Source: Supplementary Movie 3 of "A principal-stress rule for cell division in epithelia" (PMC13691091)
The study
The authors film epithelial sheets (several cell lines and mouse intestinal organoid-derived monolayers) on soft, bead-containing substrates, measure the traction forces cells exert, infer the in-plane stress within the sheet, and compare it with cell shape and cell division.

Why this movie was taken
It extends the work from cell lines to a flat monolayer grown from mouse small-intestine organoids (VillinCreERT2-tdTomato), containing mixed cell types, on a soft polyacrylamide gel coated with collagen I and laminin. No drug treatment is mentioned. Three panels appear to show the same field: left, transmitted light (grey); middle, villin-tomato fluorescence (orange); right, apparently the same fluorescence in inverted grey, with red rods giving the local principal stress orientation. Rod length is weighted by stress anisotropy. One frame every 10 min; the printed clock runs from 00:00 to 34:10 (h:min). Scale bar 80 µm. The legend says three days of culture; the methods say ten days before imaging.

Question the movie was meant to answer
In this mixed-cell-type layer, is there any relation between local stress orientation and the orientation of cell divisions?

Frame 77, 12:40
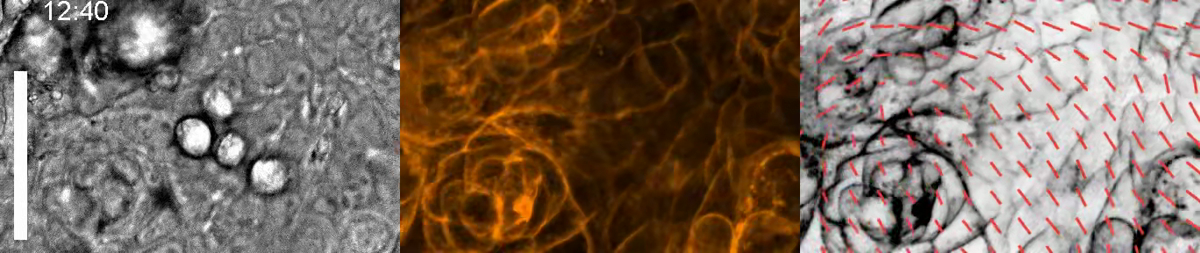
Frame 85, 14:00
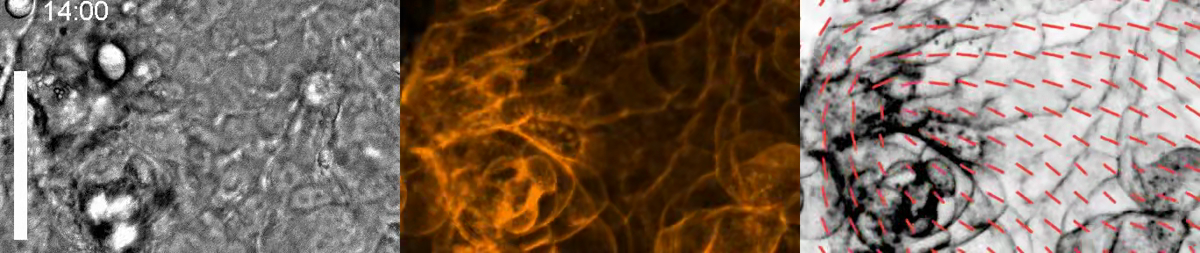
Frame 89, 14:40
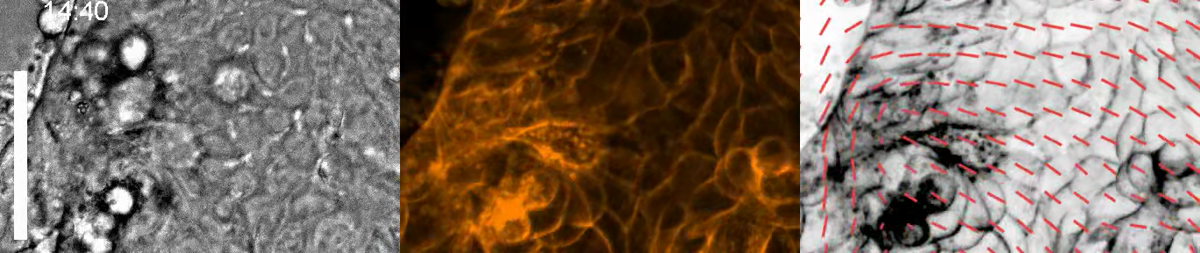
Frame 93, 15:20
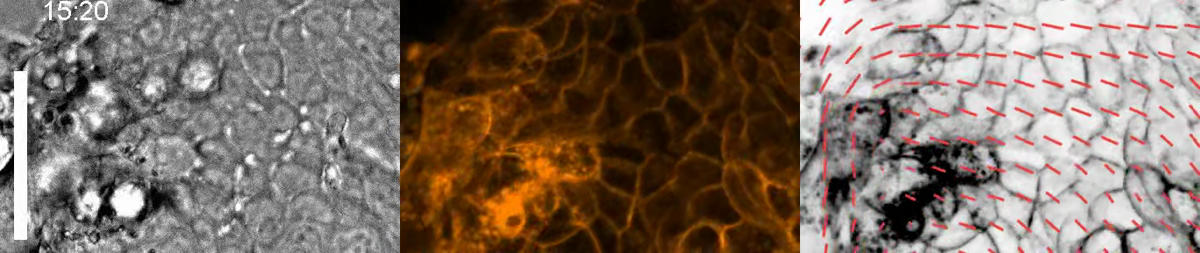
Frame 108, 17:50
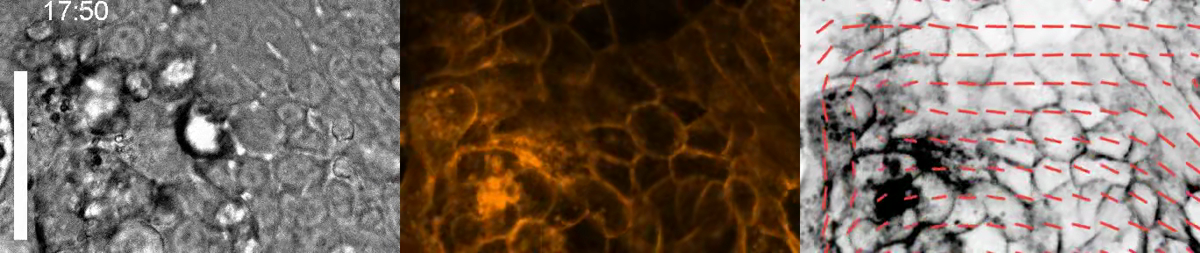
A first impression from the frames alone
The stress field winds around a point like a half-integer defect beside the retracting margin, and the winding near the core later looks reversed. Seen: at 13:40-14:40 rods are steep along the margin, tilt one way above, lie side to side farther in and tilt the opposite way below, so the axis turns by about half a turn around a spot of short rods. This reads as a comet-like +1/2 pattern. At 15:20 the turn below the spot has changed and, by 17:30, the pattern around the core is closer to a trefoil (-1/2). The change falls close to the end of edge retraction. Established: in other epithelia, +1/2 defects of cell shape have been linked to compression and extrusion. Inference: a defect of the stress axis, separate from cell shape, may organise crowding and the dying-looking core here. The notes describe curved stress but no winding.

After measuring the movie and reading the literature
Ordinary stress defect passes near a sheet edge
In this one gut-cell sheet the drawn stress directions do wind half a turn around a point near the free edge, but the later opposite winding is a second, separate point, and both resemble stress defects the source paper already describes in another cell type; whether they help to build the crowded core is not shown.

Not testable here: whether the winding survives masking the gel inside the inference, and whether isotropic stress changes with it. Extrusions were not counted. So cause is open, and everything below is one event in one movie.

The first reader saw the stress axis turn by half a turn near the margin of a gut-organoid sheet, then apparently reverse beside a dense bright core. I read each red rod back into an angle and measured the winding; synthetic defects return the right sign.

The first half holds. A +1/2 encloses the upper left in 30 of 30 frames from 76 to 105. A tighter loop without column 0 and row 0 keeps it in 23 of 23 frames from 81 to 103, though some neighbour steps there reach 75-85 deg. The linked track lasts 6.3 h, the longest of 59 here.

The reversal does not hold. A -1/2 appears at the lower left at frame 102, and in 4 of 4 frames to 105 both exist, about five cells apart in the first two, before the + leaves at the corner. Near the core there was no net winding in 23 of 26 earlier frames.

A role in crowding is not supported, but not everything speaks against it. After frame 84 defects are more frequent near the core than far away. That region also holds short rods and the change from steep to flat axis, so the excess may be geometric. Timing is against a cause: the core is at its largest sampled size by frame 87, when the + is 40-55 um away, and is shrinking when the - arrives.

A likely but untested cause of the + is that the axis follows the edge near the margin (60-65 against 68 deg at frame 89) and lies flat farther in. Only two of five edge fits were usable for this, and the + begins 2.5 h before gel is visible. Inference artefact remains a rival: rods of nearly full length are drawn on bare gel, and field edges are uncertain in stress inference. Texture of the membrane image does not wind in 18 of 23 frames, yet its axis partly agrees with stress in this region (26 deg median), so independence from cell shape is not established.

Such defects are common: the same code finds nearly balanced signs in 3 of 3 other movies measured, MDCK, MCF10A and keratinocytes, some lasting over 6 h. The source paper already names, maps and tracks them in MDCK. What is left is one further example in an organoid layer, with its proposed role unsupported.

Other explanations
1. Inference artefact of unmasked gel or field border: about 35% as contributor, 15% as whole cause. FOR: the 4 rods found on bare gel (3 at f89, 1 at f93) are 17.7-20.1 px, near full length, where there is no sheet to bear stress; column-0 rods in rows 4-7 are within 20 deg of vertical in 91% of entries in f81-110. AGAINST: the inner loop still winds in 23 of 23 frames; the right side shows no such alignment (0% vertical) and cut rods show the field continues past the panel. Not excluded without tractions.
2. Defects organise crowding or the core: about 7%. FOR: after f84 defects are enriched near the core, + 0.012 and - 0.026 per frame per plaquette within 1.5 cells, 0.019 and 0.013 at 1.5-3, against 0.0007 and 0.0011 beyond 5, so the reader's refuter 'no more frequent near the core' is not met. The -1/2 sits about 16 um from the core. The enrichment is confounded: the core lies in the left columns where the axis changes anyway and rods are short. AGAINST cause: the core is 1,514 px by f87 and down to 854 px at f102 when the -1/2 arrives; the + sat 40-55 um away; a bright spot was at the same place by f60.
3. True sign reversal: <3%; 4 of 4 overlap frames speak against it.
4. Rod-reading noise: about 3%; persistence and smoothing argue against it, some large steps for it.
5. Copy of a cell-shape defect: about 15%. AGAINST: fluorescence texture winds zero in 18 of 23 frames on the same loop. FOR: in that region the stress-texture angle has a median of 26 deg against 49 over the panel in f80-106, so the axes partly agree there. Texture is not cell segmentation, so separation from shape is untested.

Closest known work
Nearest: PMC13691091 (source, opened): the same object, half-integer defects of the inferred principal-stress axis, tracked in confluent MDCK. Left as new: one example in an organoid-derived layer near a free edge. PMC10112887 (opened, passages): simulated layer in which extrusions correlate with half-integer shape defects, citing Saw et al. 2017 for epithelia; shape, not stress axis. PMC3585344 (opened, passages): stress is zero at a free edge and unknown at optical edges, with boundary artefacts; a different inference method. PMC13469578 (abstract only): model of defect stress and hole formation in MDCK. Saw et al. 2017 not opened.

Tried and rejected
Strict bare-gel mask found only 6 grid entries, replaced by a margin trace, of which 3 of 5 edge fits are noise-limited. The first grid fit of Movies 6 and 7 locked on harmonics, corrected in a check, with 76-80% valid plaquettes there. Gap filling raises counts to 212/211 from 168/164. Border alignment as sole cause was tested and not seen on all sides. Isotropic stress is not shown in this movie; extrusions were not counted; raw tensors are not available.

